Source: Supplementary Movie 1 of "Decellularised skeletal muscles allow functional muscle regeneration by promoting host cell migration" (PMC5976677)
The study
The authors remove the cells from rat hindlimb muscles by perfusion with three different protocols. They implant the resulting scaffolds in mice in place of a resected leg muscle, and also seed them with mouse cells in culture, to test how the scaffolds support muscle cells.

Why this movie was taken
It belongs to the culture experiments. A scaffold prepared with the detergent SDS, which leaves mainly extracellular matrix, was injected with primary mouse muscle stem cells and muscle fibroblasts (seeding mix given as 70:30). Cultures had two days in growth medium, then low-serum medium; the text links the movie to 7 days of 3D culture. Muscle stem cells can differentiate into elongated, multinucleated myotubes. The view is a single greyscale panel that appears to be transmitted light, with no visible fluorescent marker, label, clock or scale bar. Frame interval, duration and magnification are not stated.

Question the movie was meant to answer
What do the cells in the seeded scaffold do during the recording; does anything move or change shape, and if so where and in what pattern over time?

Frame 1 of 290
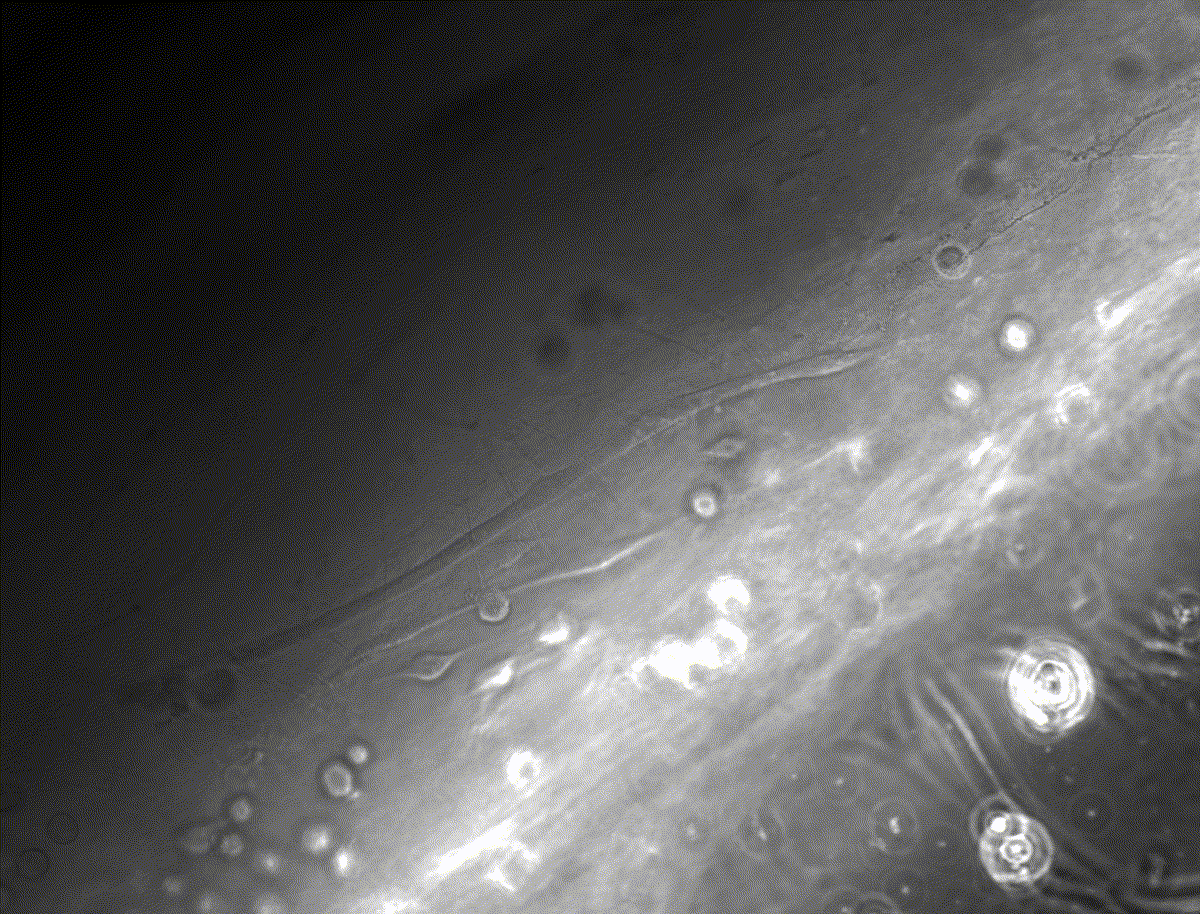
The system is a muscle's extracellular matrix, stripped of its original cells and now repopulated. In living muscle, collagen and basement membrane sheathe each fibre, anchor it and transmit its force. Myoblasts descended from muscle stem cells leave the cell cycle, align and fuse into multinucleated myotubes, a switch that low-serum medium promotes, while fibroblasts maintain and remodel the matrix. In other cultures, maturing myotubes assemble sarcomeres and couple membrane depolarisation to calcium release, so they can twitch spontaneously. The recording can test whether cells on this scaffold reach that contractile stage, or only crawl and reshape.

At this moment some cells have attached and elongated. A very long, slender, gently curved structure lies along the grain of the scaffold, and a thinner tapered one runs nearly parallel beside it. Both are probably myotubes guided by the matrix, although nuclei and striations cannot be resolved, and a matrix fibre or stretched fibroblast remains possible. Short spindle cells nearby could be unfused myoblasts or fibroblasts. Many rounded cells have not spread and may be loosely attached, dying or dividing. The dense matrix band is fibrous, with looser strands along its margin, and its thickness hides any cells deeper inside. A single frame cannot show contraction.

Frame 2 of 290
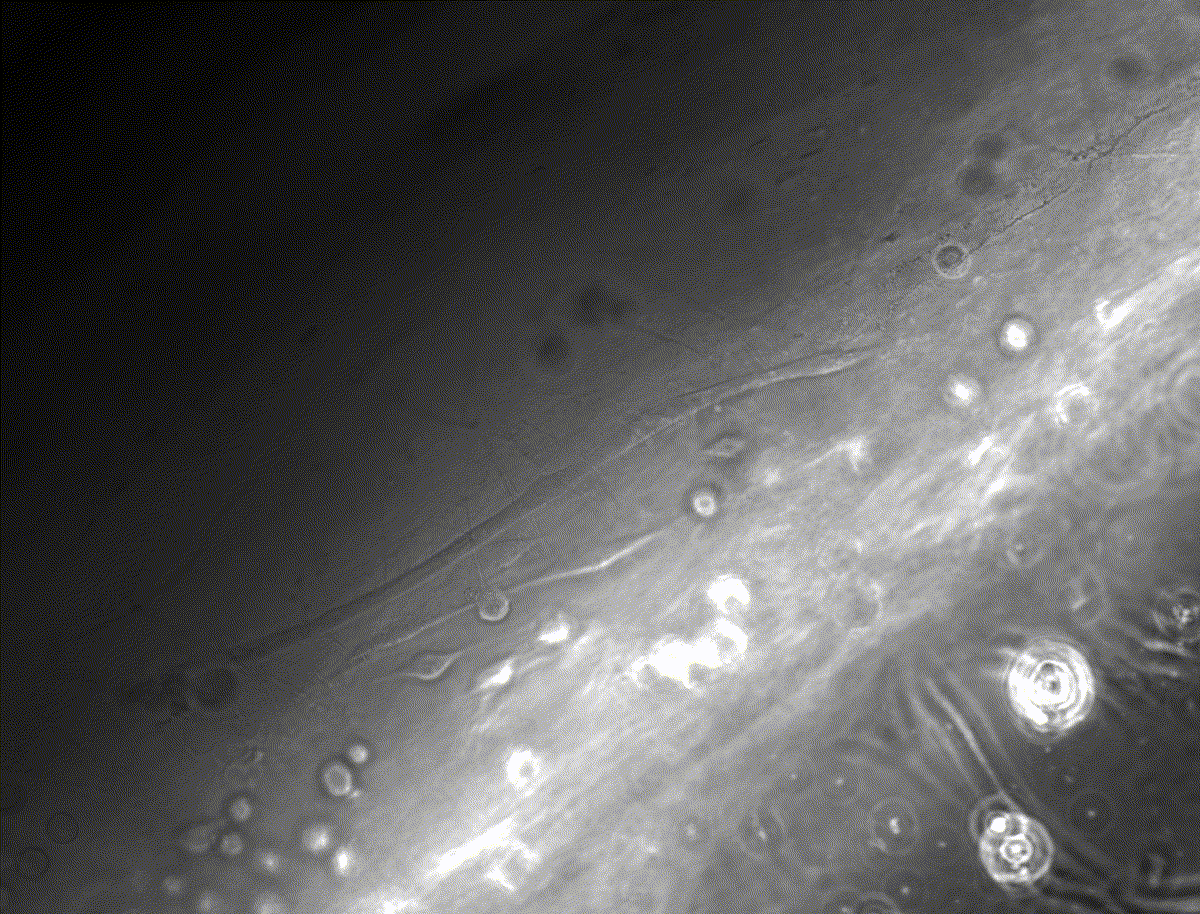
The cells are quiescent across this single step. The long, slender presumed myotube keeps its length, curvature and end positions, the thinner one beside it is not measurably shorter or thicker, and the spindle cells keep their outlines. No twitch is caught here, but this does not show that the myotubes cannot contract: spontaneously active muscle cells in other cultures rest between brief contractions, and one pair of frames could easily fall within such a pause.

The rounded cells also hold their places beside the elongated ones, so no flow is visibly carrying them along. They may be weakly attached or simply resting in still medium. The matrix strands are not visibly displaced either, giving a resting baseline: a later contraction should shorten or bend a myotube and perhaps tug nearby matrix and cells, then relax back, whereas crawling would shift individual cells gradually.

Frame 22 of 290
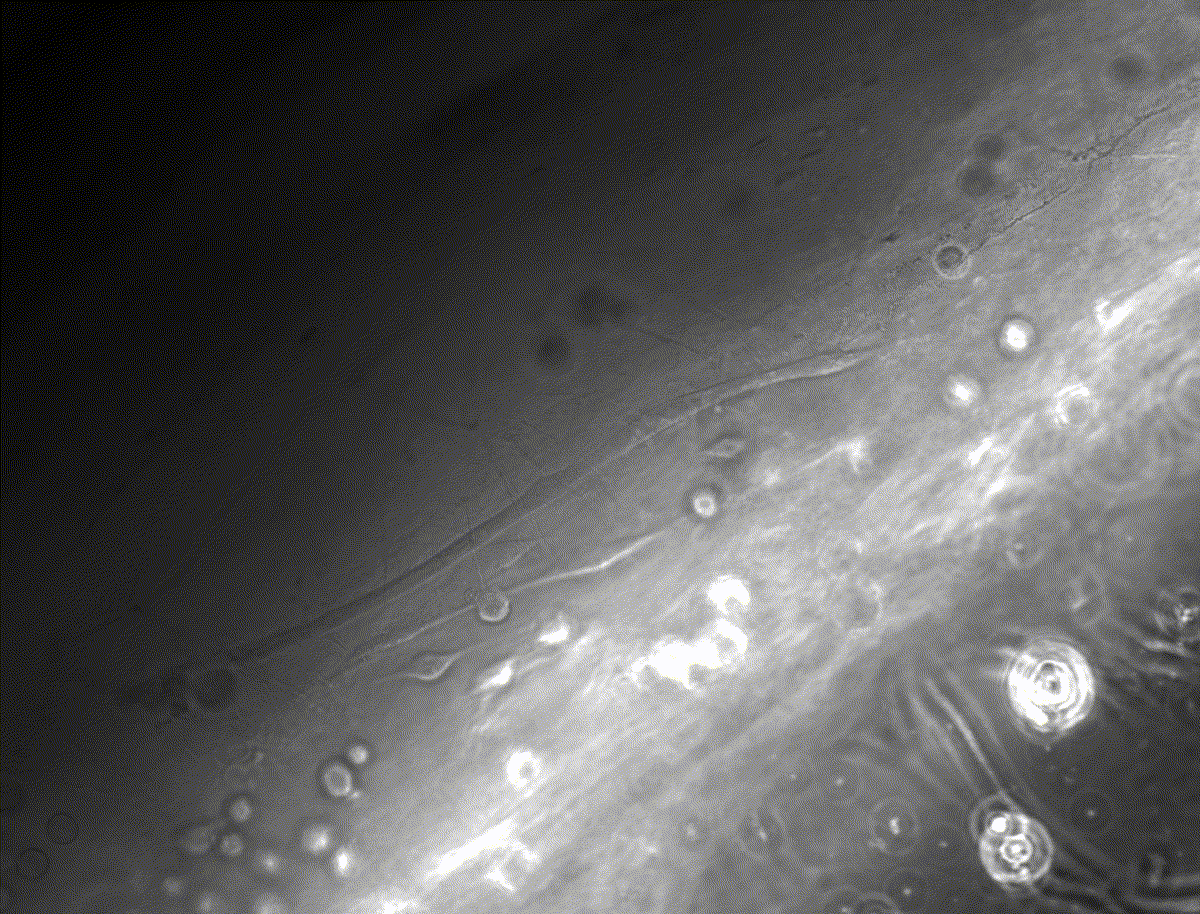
The long myotube twitches three times in this interval, then rests again by frame 22. At frames 5–6, 11 and 16–17 its two ends are drawn toward each other, shortening the cell by roughly half a percent, and its gentle S-curve straightens slightly as it comes under tension. The end flanked by dark rounded bodies travels about three times as far as the opposite end, so it is probably the more loosely anchored. Each pull appears within one frame and is gone within about two, with no net change left behind.

Shortening and elastic return in the same cell identify it as contractile, which strongly supports calling it a myotube and implies working contractile filaments. In other muscle, calcium released from the sarcoplasmic reticulum starts such a pull and its re-uptake ends it; calcium is not visible here. Nearby spindle cells and matrix are tugged by much smaller amounts and spring back, so the cell is mechanically coupled to the scaffold. At frame 22 the whole scaffold shifts slightly sideways as one, which is sway, not contraction.

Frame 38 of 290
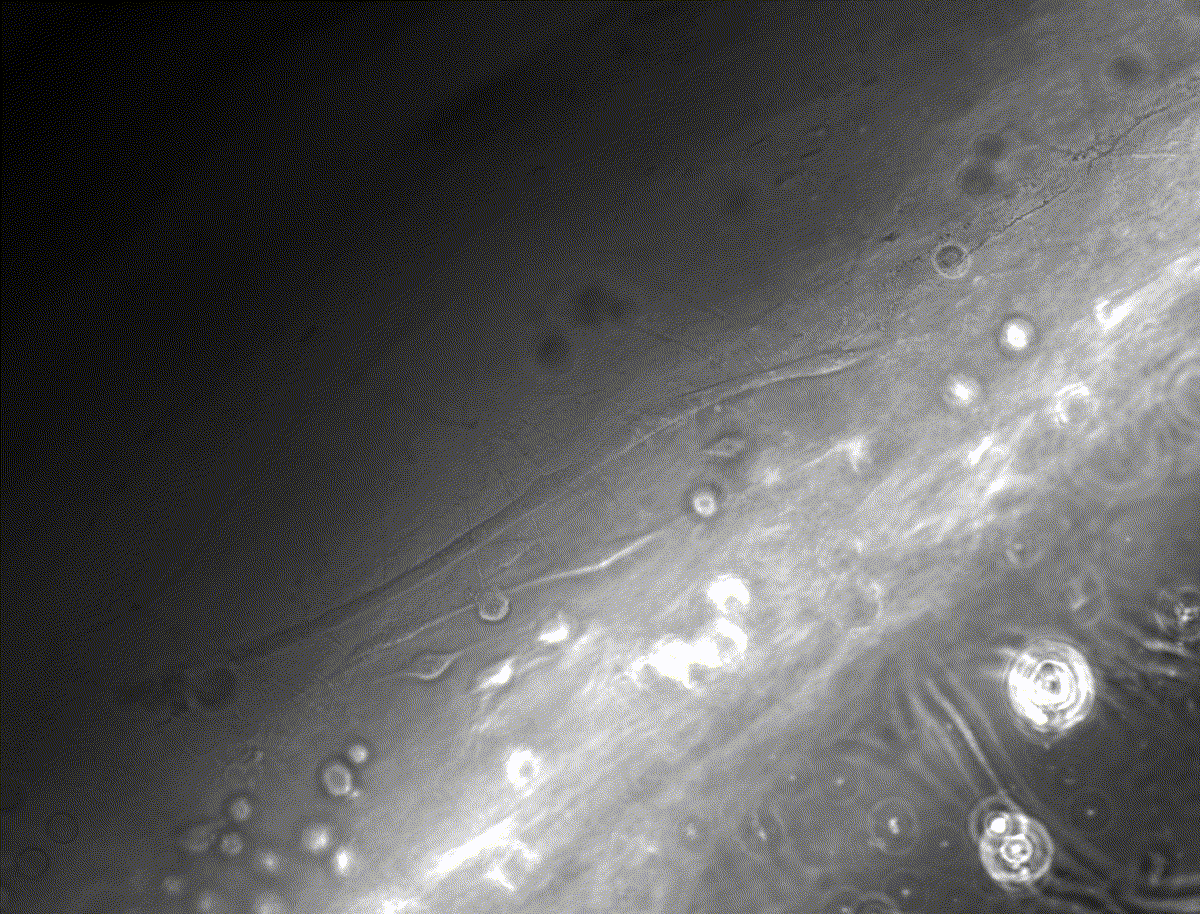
The long myotube goes on twitching spontaneously, with strong contractions at frames 28 and 33–34 and a much weaker one, or the edge of one, at frame 23. Both ends again move inward in the same frame, and the cell is back at its resting length and curve by frame 38. The two halves shorten together with no lag that the frames can resolve, which suits a membrane depolarisation that spreads along the whole cell before it visibly shortens.

No nerve cells were seeded, so the trigger probably arises in the muscle culture itself. Cultured rat myotubes also contract spontaneously, with action potentials recorded alongside (PMC5095645), but voltage is not measured here. The thinner neighbour and the spindle cells show only small displacements in step with the long cell, as expected if the matrix carries its pull to them. They show no twitches of their own, and no cell crawls.

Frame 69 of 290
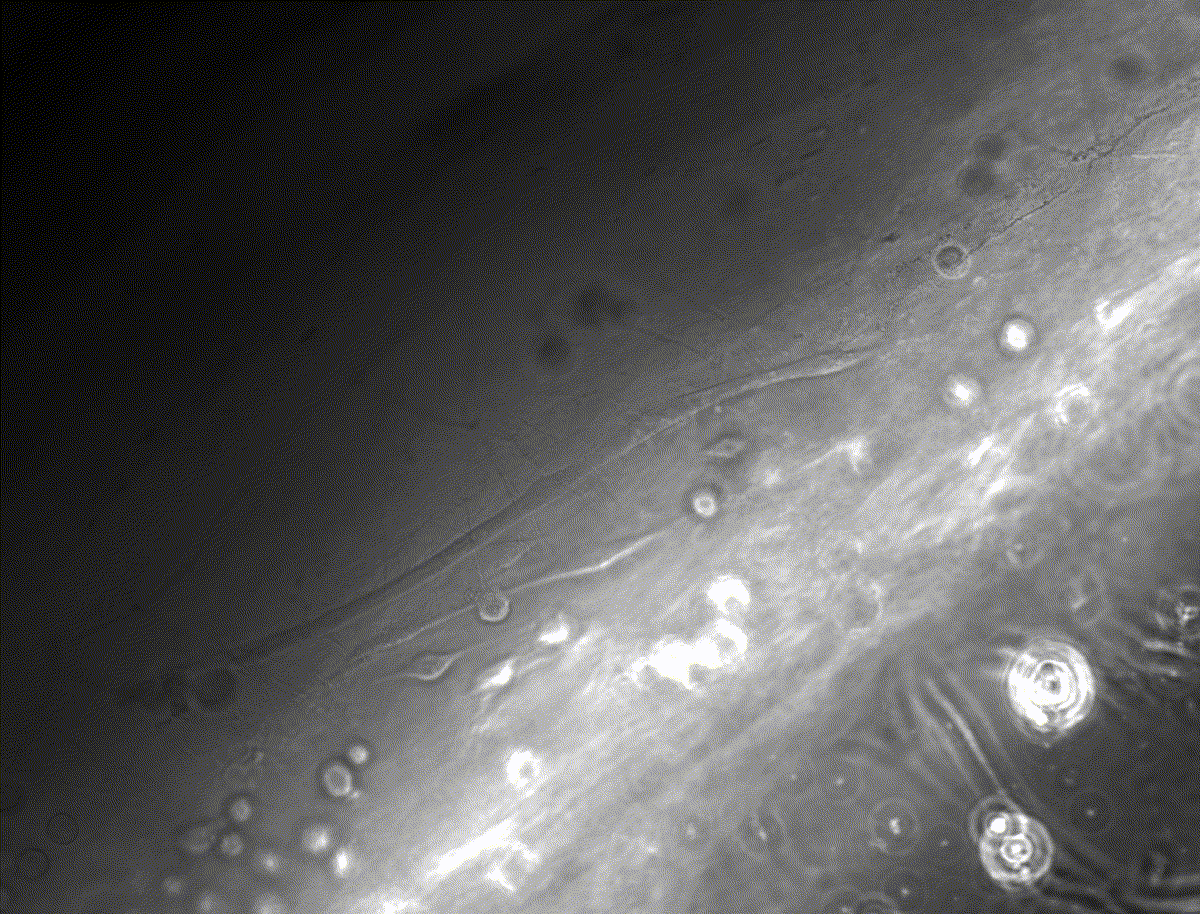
The long myotube twitches repeatedly, at about frames 40, 45, 52, 56, 61 and 66, and is relaxed again at frame 69. Contractions come every four to seven frames, so the cell is firing in an irregular series rather than giving isolated twitches. Shortening at frame 61 looks weaker than the rest, though a brief peak can fall between frames and be under-recorded.

Between twitches the cell returns to the same length and curve, so tension does not build up: contraction ends fully and the cell and its attachments recoil before the next one. The rounded cells just beyond both ends are drawn slightly toward the myotube's middle and then released, showing that its force reaches the matrix ahead of its tips. The thinner neighbour and the spindle cells are carried along by smaller amounts but do not contract independently. No migration or lasting remodelling is visible, and the slight movement of the whole scaffold at frame 69 leaves the myotube's length unchanged.

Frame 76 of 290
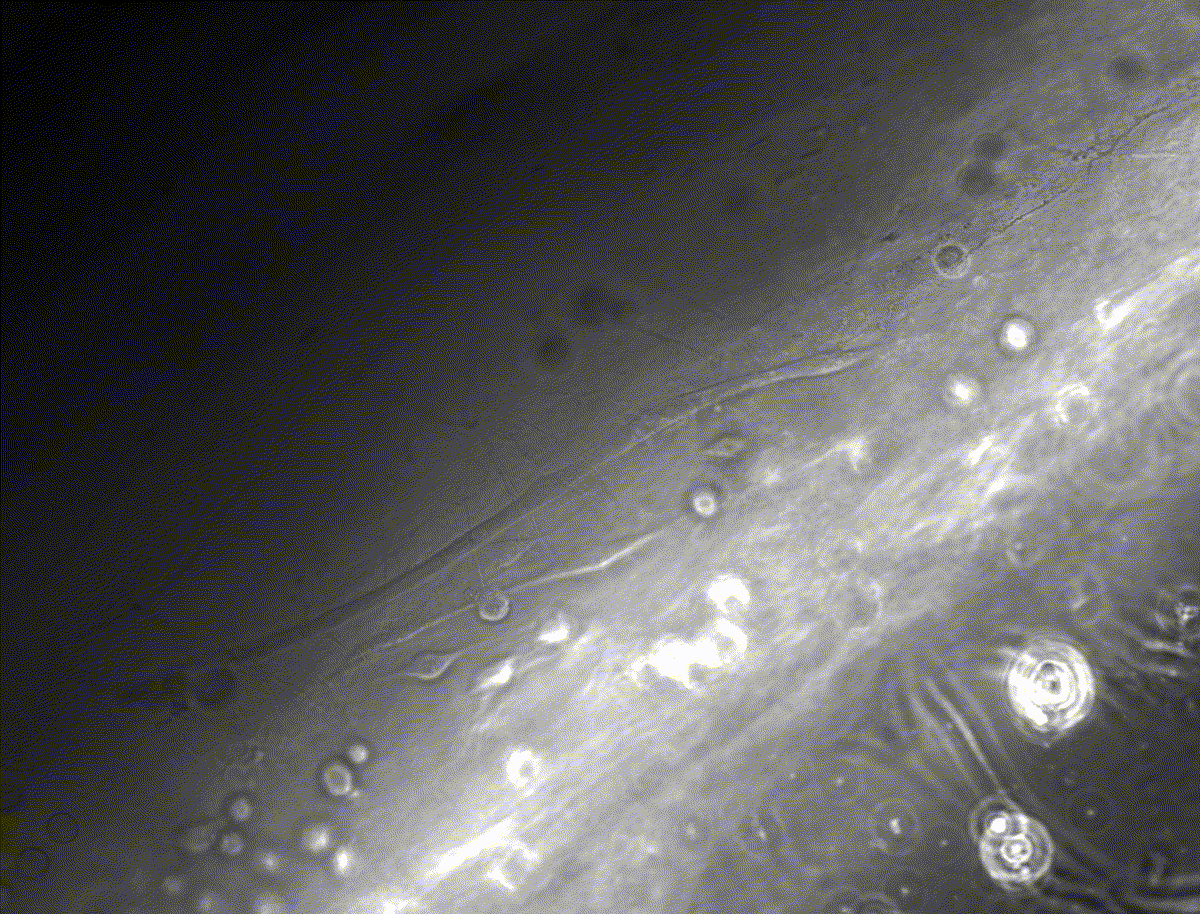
The long myotube completes one full twitch in this short interval: it shortens abruptly at frame 71, is still partly contracted at frame 72 and has relaxed by frame 73, then rests through frame 76. Onset takes no more than one frame and relaxation about two. That asymmetry fits muscle elsewhere, where calcium release and cross-bridge attachment are faster than calcium re-uptake and detachment, although the frames are too sparse to time either phase.

The end beside the dark rounded bodies makes the larger inward movement, while the opposite tip moves a shorter distance toward it. The sideways straightening of the curve and the inward movement of both ends occur together and reverse together, which a focus shift would not produce. Large ringed bodies beyond the matrix band do not move, so camera movement is not the cause. The thinner neighbour stays passive.

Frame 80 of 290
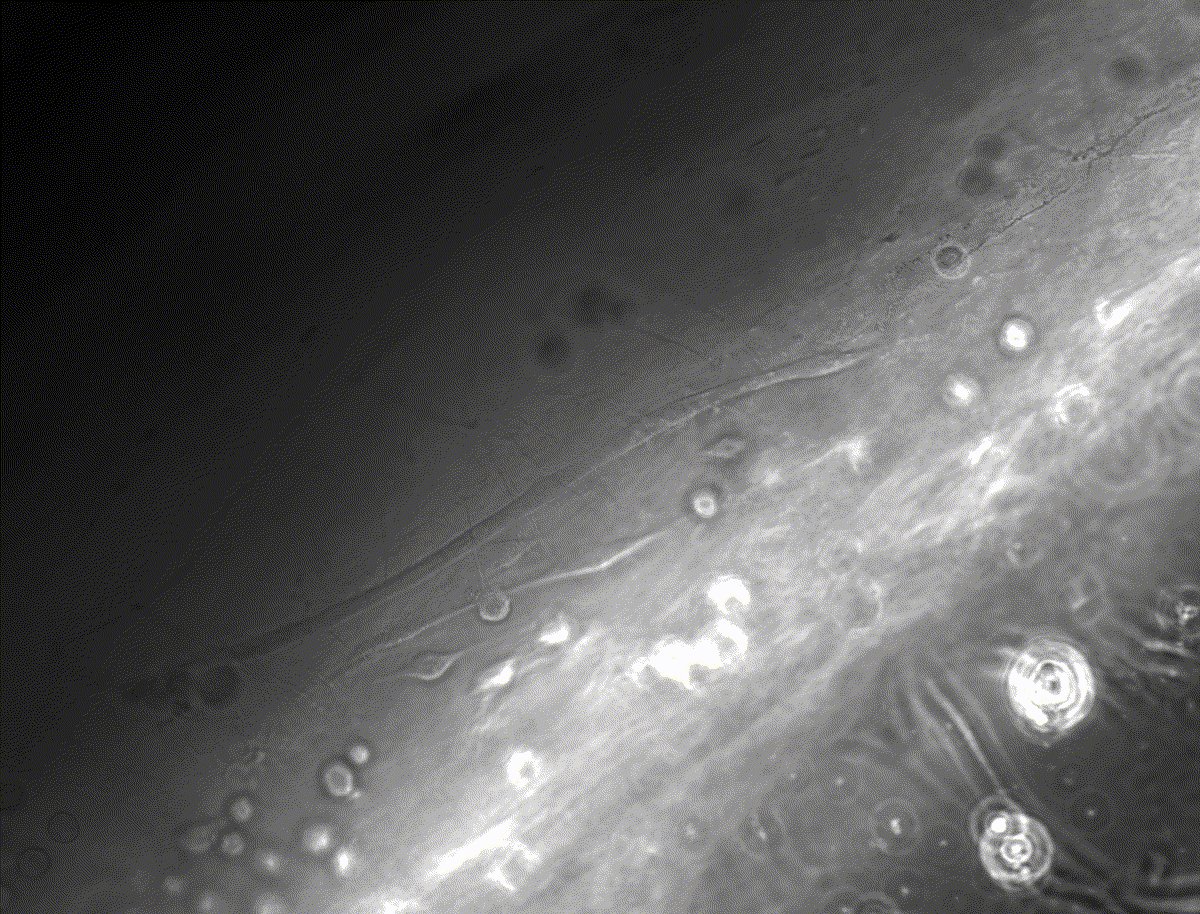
After a pause of about nine frames, the long myotube twitches again at frame 80, and this frame catches it contracted. Its two ends are closer together by about 0.6% of the cell's length: the dark bodies at one end are pulled toward its middle and the opposite tip moves back toward them. The middle straightens and the fine strands crossing it are carried sideways with it. One frame earlier it was at rest, so onset is again faster than the frame interval.

This gap is longer than most between earlier twitches, so the trigger is irregular rather than clock-like, perhaps because the membrane drifts to threshold at varying rates. The clustered cells and the matrix band also move slightly, partly because the whole scaffold sways in this frame. Allowing for that sway, displacement is greatest along the myotube and fades through the matrix beyond it.

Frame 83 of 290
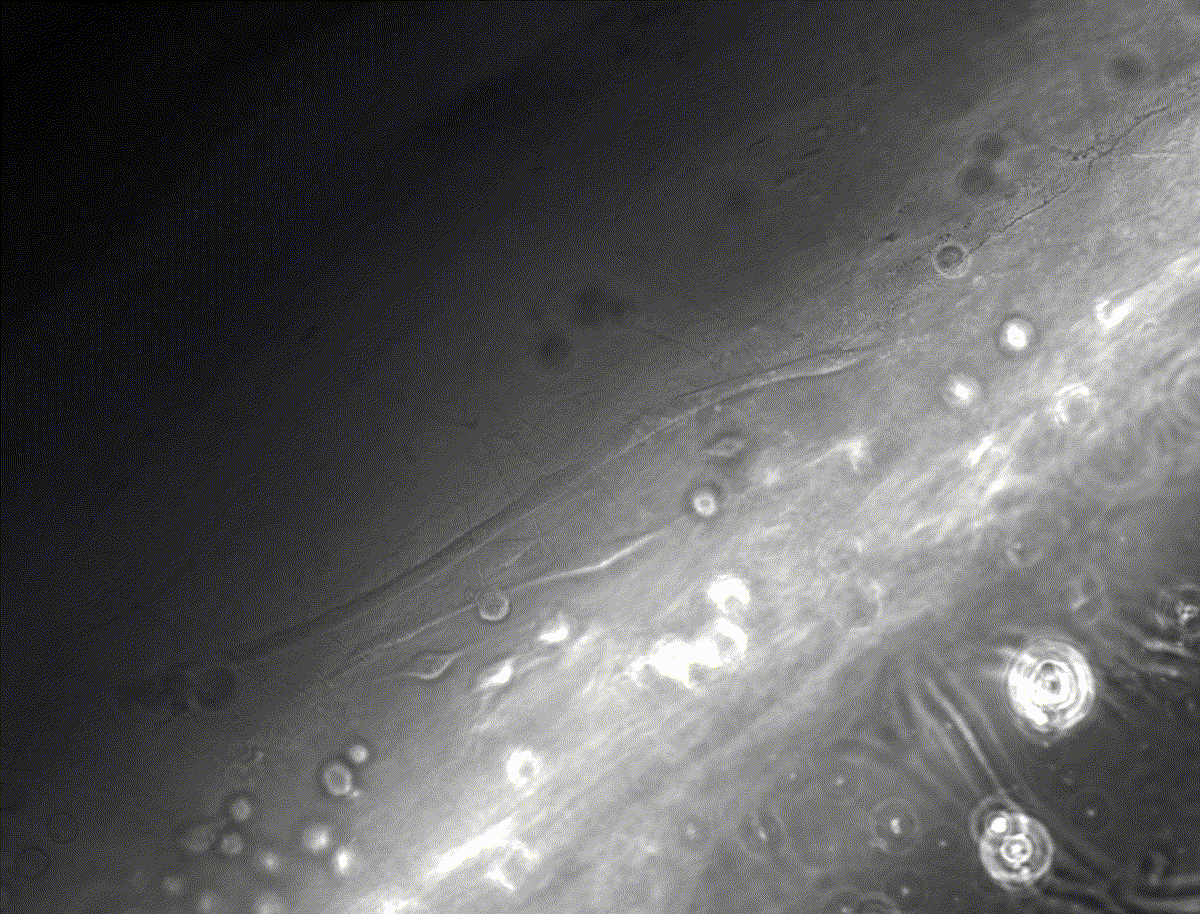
The long myotube relaxes from its frame 80 twitch. At frame 81 about a fifth of the shortening remains, and by frames 82–83 the cell has recovered its resting length and curve. The dark bodies at one end move back outward, the opposite tip returns, and the fine crossing strands swing back into place. Structures attached to the cell return with it, which fits elastic recoil of both cell and matrix.

In contracting muscle, calcium released from the sarcoplasmic reticulum lets myosin pull on actin; pumping it back lets the cell lengthen, helped by stretched attachments. Calcium and sarcomeres are not visible here, but complete, repeated recovery at the same site shows a reversible contraction rather than a one-way retraction or detachment. The thinner neighbour and the spindle cells also settle back by the tiny amounts they had been dragged.

